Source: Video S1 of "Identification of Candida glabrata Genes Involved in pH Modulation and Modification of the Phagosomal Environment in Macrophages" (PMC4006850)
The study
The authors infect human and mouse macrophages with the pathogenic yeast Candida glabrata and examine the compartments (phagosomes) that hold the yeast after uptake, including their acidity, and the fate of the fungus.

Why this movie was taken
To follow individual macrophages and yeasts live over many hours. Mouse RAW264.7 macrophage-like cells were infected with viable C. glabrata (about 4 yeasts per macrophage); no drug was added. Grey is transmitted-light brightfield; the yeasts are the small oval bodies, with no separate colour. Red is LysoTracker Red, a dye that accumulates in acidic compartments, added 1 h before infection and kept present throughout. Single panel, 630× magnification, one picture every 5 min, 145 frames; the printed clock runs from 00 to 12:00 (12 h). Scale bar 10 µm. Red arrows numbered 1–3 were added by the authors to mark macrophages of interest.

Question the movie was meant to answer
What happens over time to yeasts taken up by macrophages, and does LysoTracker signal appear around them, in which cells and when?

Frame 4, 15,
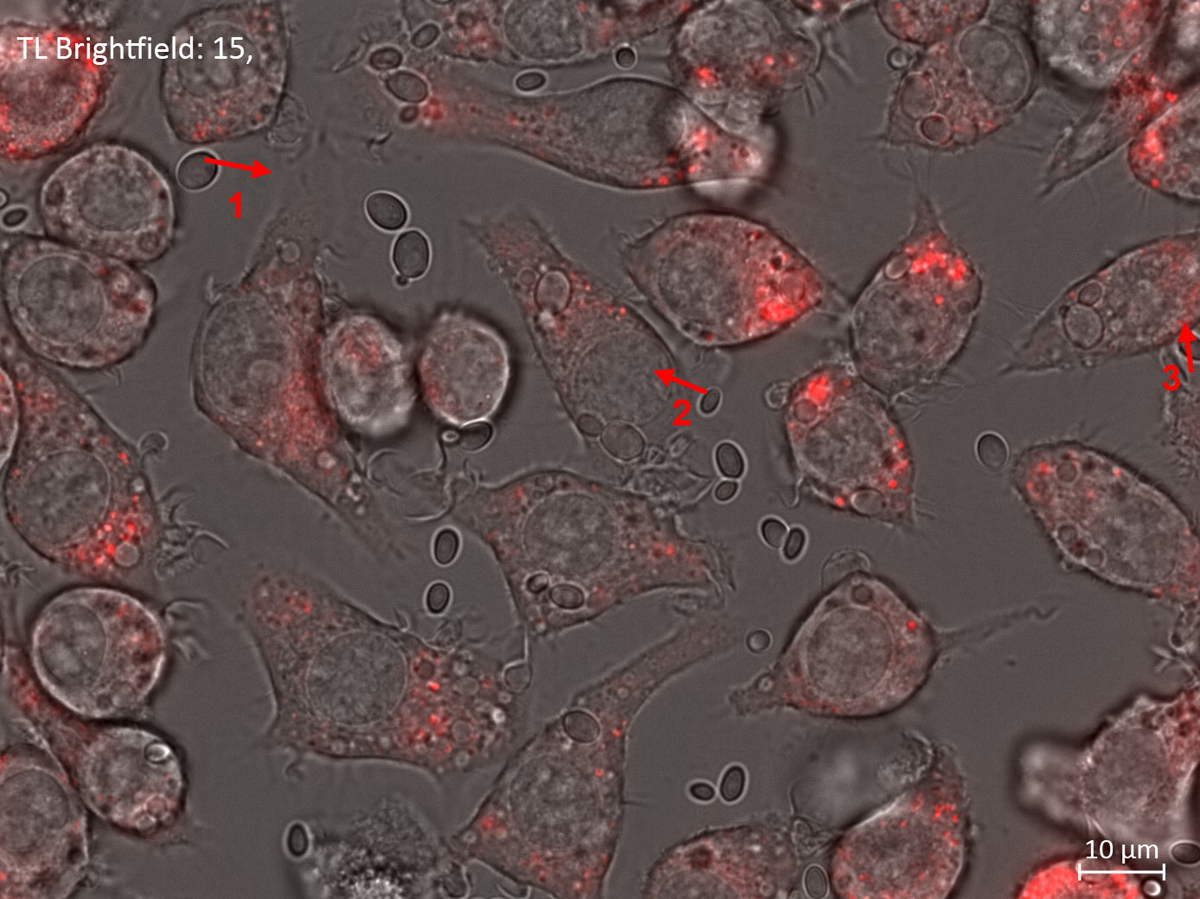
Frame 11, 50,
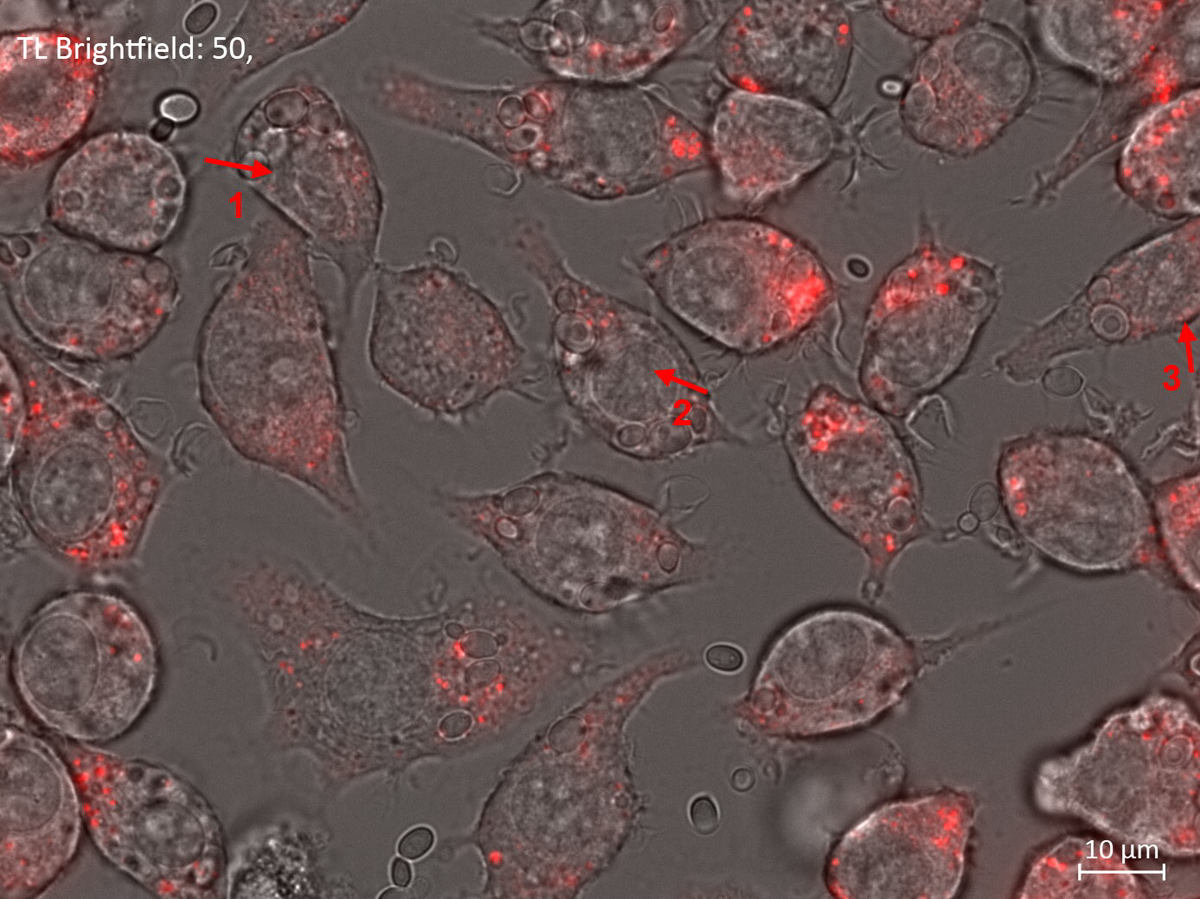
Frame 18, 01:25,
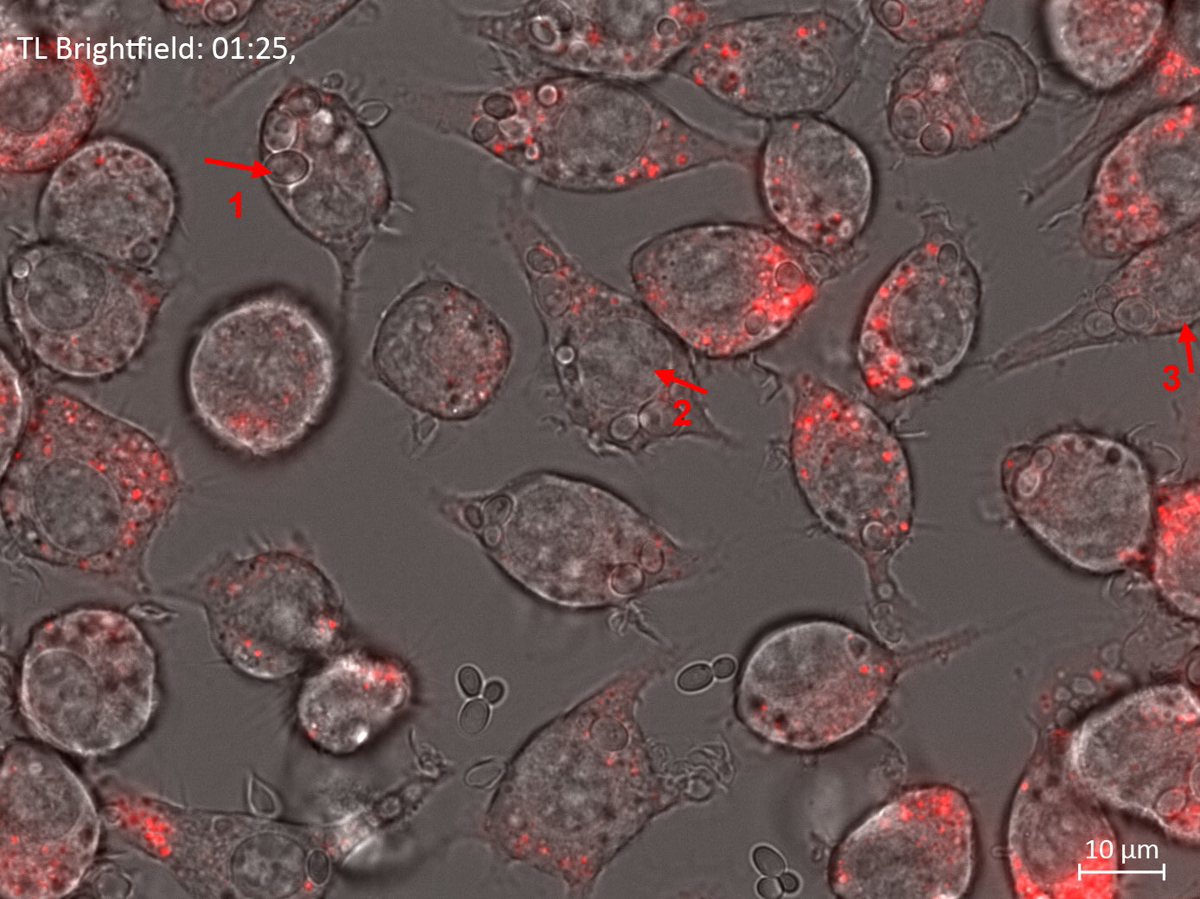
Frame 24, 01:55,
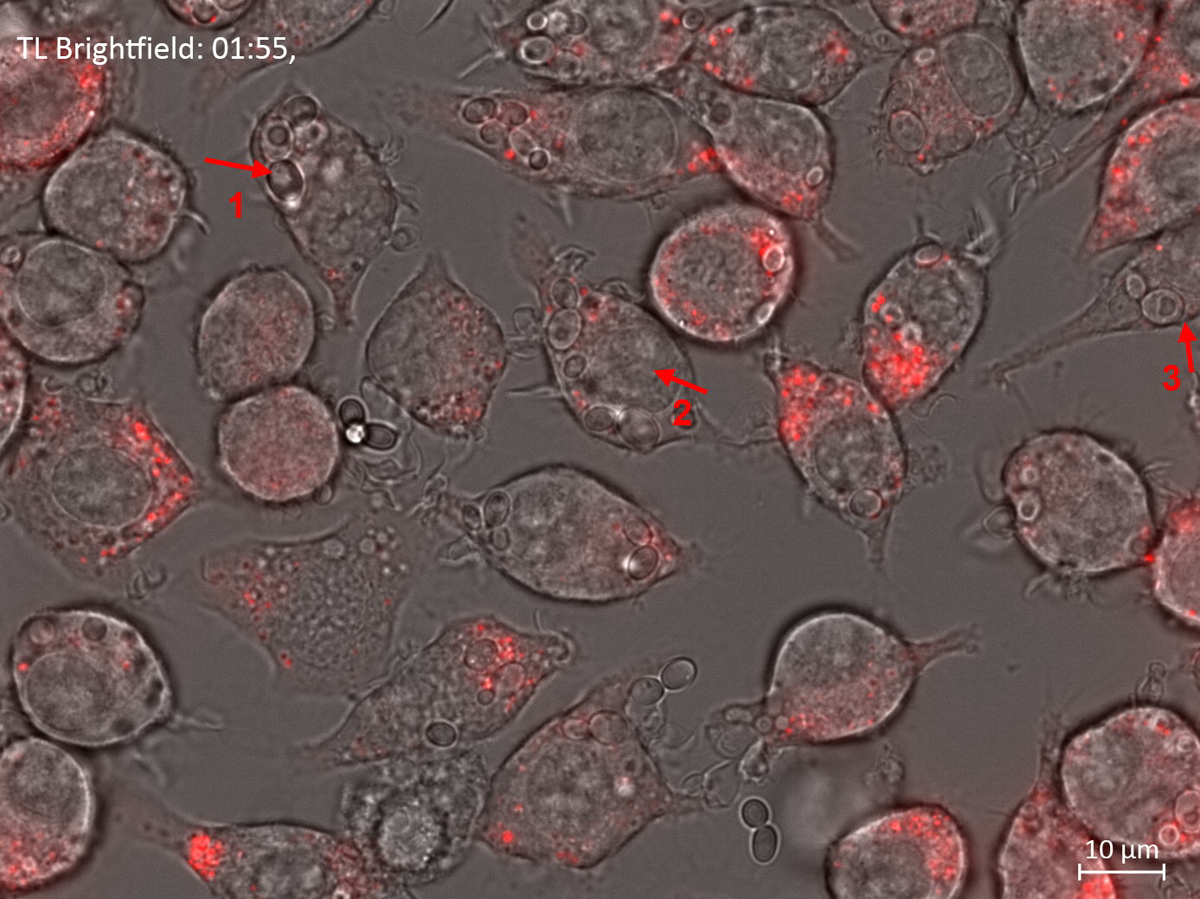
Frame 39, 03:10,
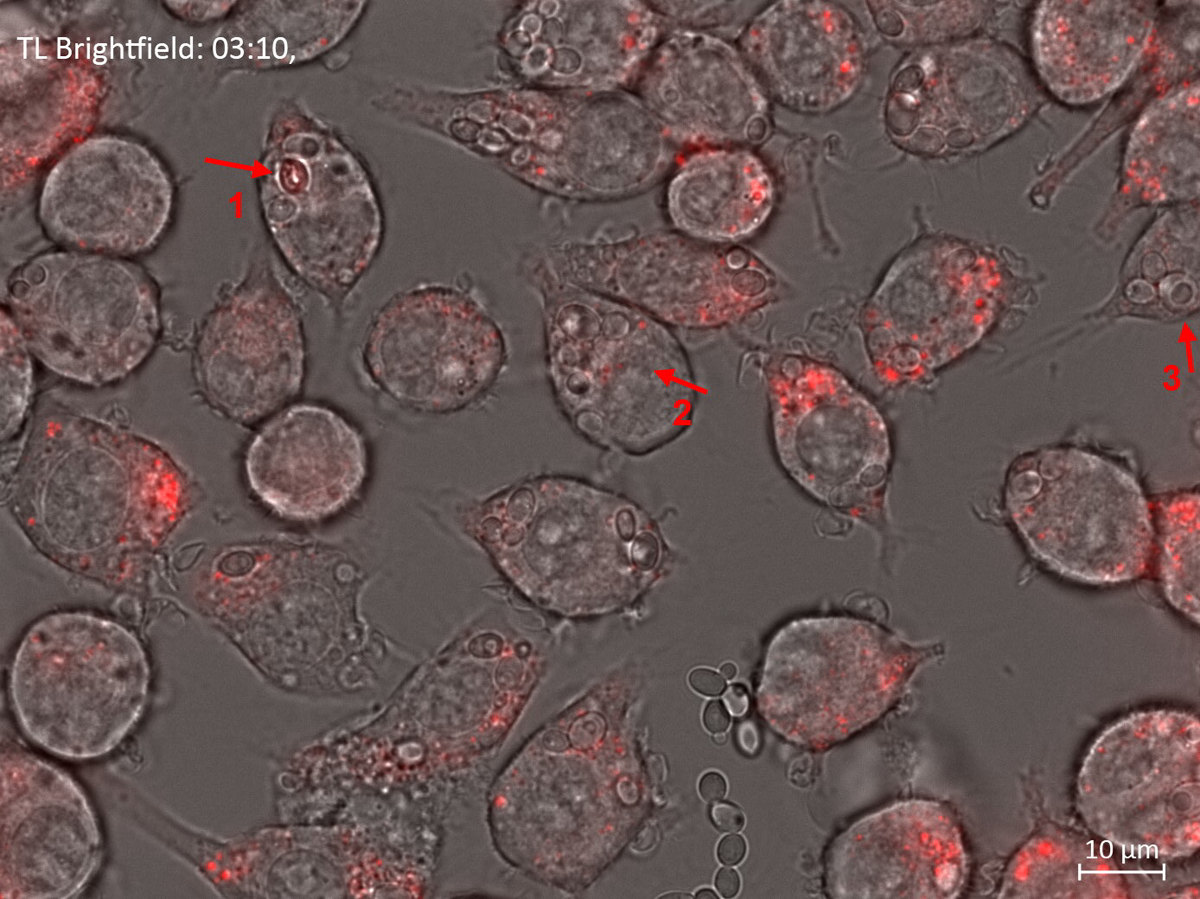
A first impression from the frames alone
A mother yeast gains a LysoTracker rim while the apparent daughter it budded inside the host stays dark. The frames show a bud enlarging on the engulfed large yeast from 00:15 to about 01:10, ending as a yeast-sized body beside its mother. At 03:45 the large double-contoured yeast has no rim; by 04:05 it has a sharp LysoTracker rim, and the adjoining yeasts do not. A bud formed inside a phagosome should start in its mother's compartment. If the tracking holds, either the phagosome split around the separating cells before one part acidified, or the dye reports a state of the mother (older wall, damage) rather than of a shared lumen. This would make fungal division a way of creating phagosomes with different fates. The weak point is identity: the host rounded and shifted around 03:35.

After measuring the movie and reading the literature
Mother yeast takes up acid dye; daughter does not
In one macrophage a yeast that had budded a daughter took up an acid-seeking dye hours later while the touching daughter stayed dark; the likeliest reason is that the mother was dying, but whether the two shared a compartment cannot be seen.

Seen in one traced pair (1 of 1): a yeast budded inside macrophage 3, then reddened while the daughter touching it stayed dark. The bud sits on the large yeast at 00:15 and reaches yeast size by about 01:10. Host rounding around 03:25-03:40 does not break the tracking; all three yeasts are visible in each frame. Red above background around the mother is at most 11 until 03:45, then 16.5 at 03:50 and 30 at 04:25; the daughter stays at 2-5. Field values are steady.

The cause is untested. There is no viability dye, phagosome membrane marker or z-stack, and one cue I first relied on failed. The mother becomes a sharp double-contoured sphere one frame before red, but its contour contrast was equally high at 03:05 without red, and another yeast shows the same look without red. Focus can produce it.

What remains favours injury of the mother. It makes no visible bud after about 01:15, while a bud appears beside the daughter from about 04:20. Red lies inside the outer contour and later forms a crescent round a vacuole-like hole, though the offset is only a few pixels. In macrophage 1 a yeast's interior turns granular at 02:35 with red at cytoplasm level, and red then climbs from 17 to 65 and fills it while a touching yeast stays at 12-20. That order is clear in only one of three yeasts: in macrophage 2 red jumps from 16 to 60 in a single frame, and macrophage 3 is unresolved.

So the dark daughter does not require a phagosome that split, as the first reader proposed, but the movie does not exclude separate phagosomes. A dye ring, as the mother shows at first, is also how LysoTracker looks around live C. albicans (PMC4324242).

Much is already in the paper. The Video S1 legend reports killing and subsequent LysoTracker acquisition at arrows 1-3 and replication beside a killed yeast in macrophage 2; the Results give the opposite order. Figure S1 shows heat-killed yeasts nearly all LysoTracker-positive and viable ones mostly not. Figures 1, 2, 4 and 6 show no live sequence or lineage. LysoTracker entry as a death sign is known in C. albicans (PMC11482207).

What is left as new is one mother/daughter pair with different outcomes: a single instance of a known kind. A membrane marker with a yeast viability reporter would decide it.

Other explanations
1. M and D lay in separate phagosomes and only M's acidified, with or before injury (first reader). About 25% as the main cause. For: M's early signal is a ring; the Results text says delivery to acidic phagosomes led to degradation; order is unresolved in 2 of 3 yeasts. Against: no membrane resolved; red lies inside the contour and leaves a vacuole-like hole; red fills the yeast in the other two. Compatible with the preferred account.
2. Dye reports the mother's age or older wall without injury. About 5%. For: M is the older cell. Against: its arrest, and a small yeast reddens in macrophage 2 (its parentage was not traced).
3. Identity swap. About 3%. Against: all three cells visible through f42-54.
4. Focus, display scaling or spliced frames as the source of the red. About 2%. Against: steady field values, dark adjacent yeasts in the same frames, persistence to f120. Focus does plausibly explain the double contour.

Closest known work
PMC4006850 (source, opened): reports the red yeast of macrophage 3 as killed then LysoTracker-positive, and replication beside a killed yeast in macrophage 2. Left over: that in macrophage 3 the red yeast is the mother of the dark neighbour.
PMC11482207 (opened by keyword): nearest for mechanism. C. albicans compartments become permeable to LysoTracker together with growth arrest, refractive change and GFP loss; used as a death proxy. Differs: hyphal compartments, other species.
PMC4324242 (opened by keyword): dead C. albicans phagosomes are LysoTracker-positive far more than live; around live cells dye is peripheral, excluded by the wall. Differs: killed before uptake. Its peripheral pattern also fits M's early ring, which counts for the rival.
PMC5964189 (opened by keyword): CFSE separates parent and daughter C. glabrata from macrophages; passages read measure division, not acid dye per relative.
PMC5440053, PMC9981703 (search abstracts only, not opened): older C. glabrata resist neutrophils; non-proliferating C. glabrata in macrophages. No matching claim seen.

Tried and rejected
Identity swap through host rounding: not found. Bud belonging to S: too distant at frame 4. Brightening, bleaching, repeated frames: none. Double contour as a sign of death: rejected, since M had comparable contrast at f38 without red and another yeast shows the look without red. Pixel spread as a measure of interior collapse: failed on macrophage 1, where the change is plain by eye, so it proves nothing elsewhere. Automatic whole-field search for red yeasts: mostly returned the drawn arrows and host lysosomes, though it re-found the red yeast of macrophage 1 at f55-65; it gives no count. Two of its hits were viewed: one possible fourth red yeast, the other a small host vesicle-sized body. Following D after about f70: not possible, progeny crowd the cell.

